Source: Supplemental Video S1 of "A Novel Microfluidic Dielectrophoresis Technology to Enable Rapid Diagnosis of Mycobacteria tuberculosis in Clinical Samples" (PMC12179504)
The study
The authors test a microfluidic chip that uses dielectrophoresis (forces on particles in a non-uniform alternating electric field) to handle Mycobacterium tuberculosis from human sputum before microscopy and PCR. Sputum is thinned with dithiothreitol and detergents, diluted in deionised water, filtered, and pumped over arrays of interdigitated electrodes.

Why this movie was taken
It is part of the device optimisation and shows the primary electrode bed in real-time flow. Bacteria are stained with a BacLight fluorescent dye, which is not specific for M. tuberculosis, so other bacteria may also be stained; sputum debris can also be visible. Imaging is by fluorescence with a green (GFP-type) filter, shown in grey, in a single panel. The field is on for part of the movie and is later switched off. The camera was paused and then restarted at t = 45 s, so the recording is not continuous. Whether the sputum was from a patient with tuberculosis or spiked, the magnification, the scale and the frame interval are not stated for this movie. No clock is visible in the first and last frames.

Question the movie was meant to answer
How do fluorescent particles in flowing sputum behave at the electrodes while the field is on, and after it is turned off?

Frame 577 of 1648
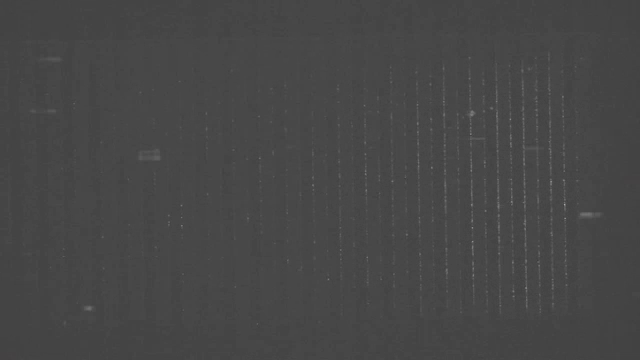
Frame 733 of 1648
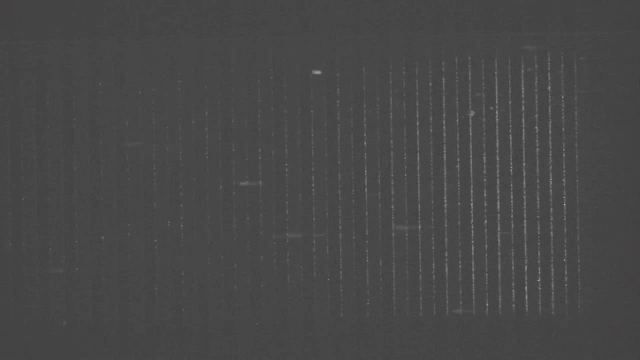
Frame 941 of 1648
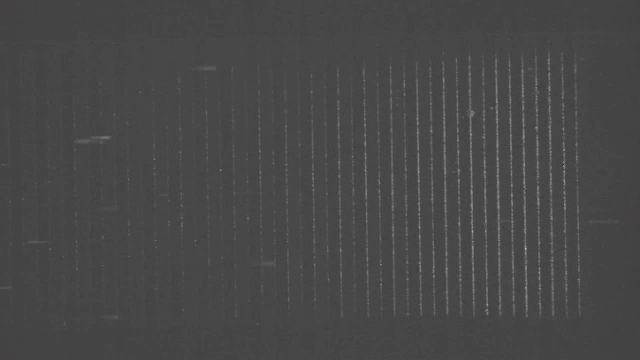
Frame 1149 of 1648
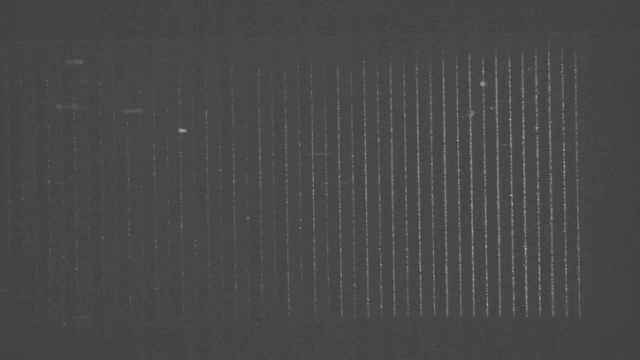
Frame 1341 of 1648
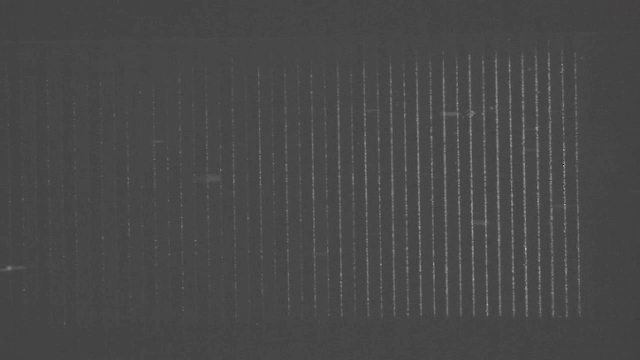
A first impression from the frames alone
The imbalance between neighbouring capture edges grows downstream. At the dense end nearly every electrode edge becomes a well-filled line. From mid-bed toward the sparse end, mainly every second line fills, so the loaded lines look twice as far apart. Unequal edges alone predict a roughly constant ratio along the bed. A ratio that grows downstream suggests a changing population: strongly polarised or low-lying particles may be stripped first on either edge, leaving weakly held ones that survive only where drag or local flow helps. A recirculation driven by the alternating field over each electrode (electro-osmotic or electrothermal) could add to this. Edge saturation upstream could also compress the ratio. In mid-bed, the stronger lines match the downstream borders of the haze bands seen at release. The pattern is seen; every cause is inferred.

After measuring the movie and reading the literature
Filling hides an uneven, leaky edge trap
In this one movie, one edge of each electrode gathers about two to three times more glowing material than the other; the imbalance seems to grow downstream largely because the first electrodes fill up and even out, and trapped spots come loose more often from the weaker edge.

What could not be done comes first: there is one movie and one field, and no reversed flow, bead run or changed illumination. The cause of the edge difference is therefore untested.

Bacteria and debris in thinned sputum are pulled to electrode edges. Neighbouring lines fill unequally: the even line beat both neighbours in 18 of 20 triplets early and 20 of 20 late. Just before the camera pause the ratio rises from 1.13 at the dense end to about 2.7 in mid-bed, then falls to about 1.8 at the sparse end. The first reader's observation holds for the first two thirds of the bed only.

The first reader favoured a changing population. Time gives a simpler part-answer. Upstream lines were also unequal when sparse, and their ratio fell as they filled in 9 of 9 triplets, for example from 2.98 to 1.28, while occupied length reached 0.99 on both sets. The first reader had named this as a possible side effect. It does not explain everything. Ratios rose in 9 of 10 downstream triplets, perhaps partly through baseline offset, and at matched loads of 32-75 units position still correlates with ratio (0.49 to 0.77, k<=30). At loads 12-32 it does not consistently. A simple filling model misses the mid-bed peak. I put filling as the main cause at about 70%, and a changing population at about 20%.

Single spots show something else. On odd lines spots come loose more often than on both neighbouring even lines in 21 of 21 cases; below k=24 the losses per gain are 1270/2233 against 207/1421, and the same detector finds almost nothing before capture. Of 354 lasting odd-line losses, 47 were followed by a gain two lines downstream (9.1 expected) and 32 one line downstream (7.0 expected), with no clear excess upstream. Gains also exceed chance before the loss, 20 and 11, so part of this is clustering. Recapture downstream is thus seen in a minority, and particle identity is unknown because the dye is not specific.

I infer that odd lines are leading edges and even lines trailing edges, from the bright bands and the missing outer line, with the same order by eye in Fig S1D. Drag as the cause is inference.

After the unrecorded pause the ratio is higher in 18 of 20 triplets, but static spots dimmed, so I do not count it as proof.

The paper, now read in full, states filling and saturation and shows alternation unremarked. What is left as new is modest: the fall of the ratio with filling and the leakier alternate edge. Reversing the flow should swap the strong lines.

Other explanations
Changing population along the bed: about 20% as a main cause (raised). For: residual position effect at matched load 32-75 and rising ratios in 9 of 10 downstream triplets. Against: no consistent position effect at loads 12-32, +0.01 R2 beyond load, two-population model R2 0.914 to 0.920 only. Particle properties were not measured.
One-sided optics: under 10% as a main cause. Against: streak and haze brightness is a plateau across bright bands; spot numbers differ, 97 against 24 on k=8-15 at 471-560; loss hazards differ in 21 of 21 lines. Illumination was not varied, so not formally excluded.
Detector or display clipping: under 5%; maximum 181 of 255 in the one frame checked, and occupied length itself saturates.
Electro-osmosis or electrothermal flow: about 10% as contributor to the bias; not testable here. The paper places AC electro-osmosis below 500 kHz and works at 10 MHz.
Photometric change across the pause: real, since static spots dim, but a uniform change does not explain odd lines losing more than even ones or downstream gains.

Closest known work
Nearest: PMC12179504 (source, fully read): same movie; edge trapping, right-to-left filling and saturation already stated, alternation visible in figures. Left as new: the edge ratio, its fall with filling upstream, and the higher loosening rate on alternate edges. PMC7019690 (opened by keyword): trap-and-release in flow at electrode edges, but release is forced by changing frequency, with beads; no edge comparison in passages found. PMC12461443 (review, opened by keyword): filter saturation in packed beds, not edge-resolved. PMC13604522 (opened by keyword): DEP against drag on interdigitated electrodes, modelled for a droplet. PMC10433858 (opened by keyword): same technology, no edge analysis in passages found. PMC12190712 (opened by keyword): no match. Search covers open titles and abstracts only; absence is not proof.

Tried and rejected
Constant ratio: R2 0.932 against 0.979. Growth to the sparse end: not seen pre-pause. Pure filling at every position: rejected, since ratios rose in 9 of 10 downstream triplets and position matters at load 32-75. Leak and two-population terms in a kinetic model: no useful gain, but fits were limited to 25 evaluations. First hop count (105 against 23 of 614 losses): withdrawn as a headline because it summed lags and included brief flickers; replaced by lasting events with a before-loss control. Events as detector noise: rejected by the pre-capture control. Exact duplicate frames: none.

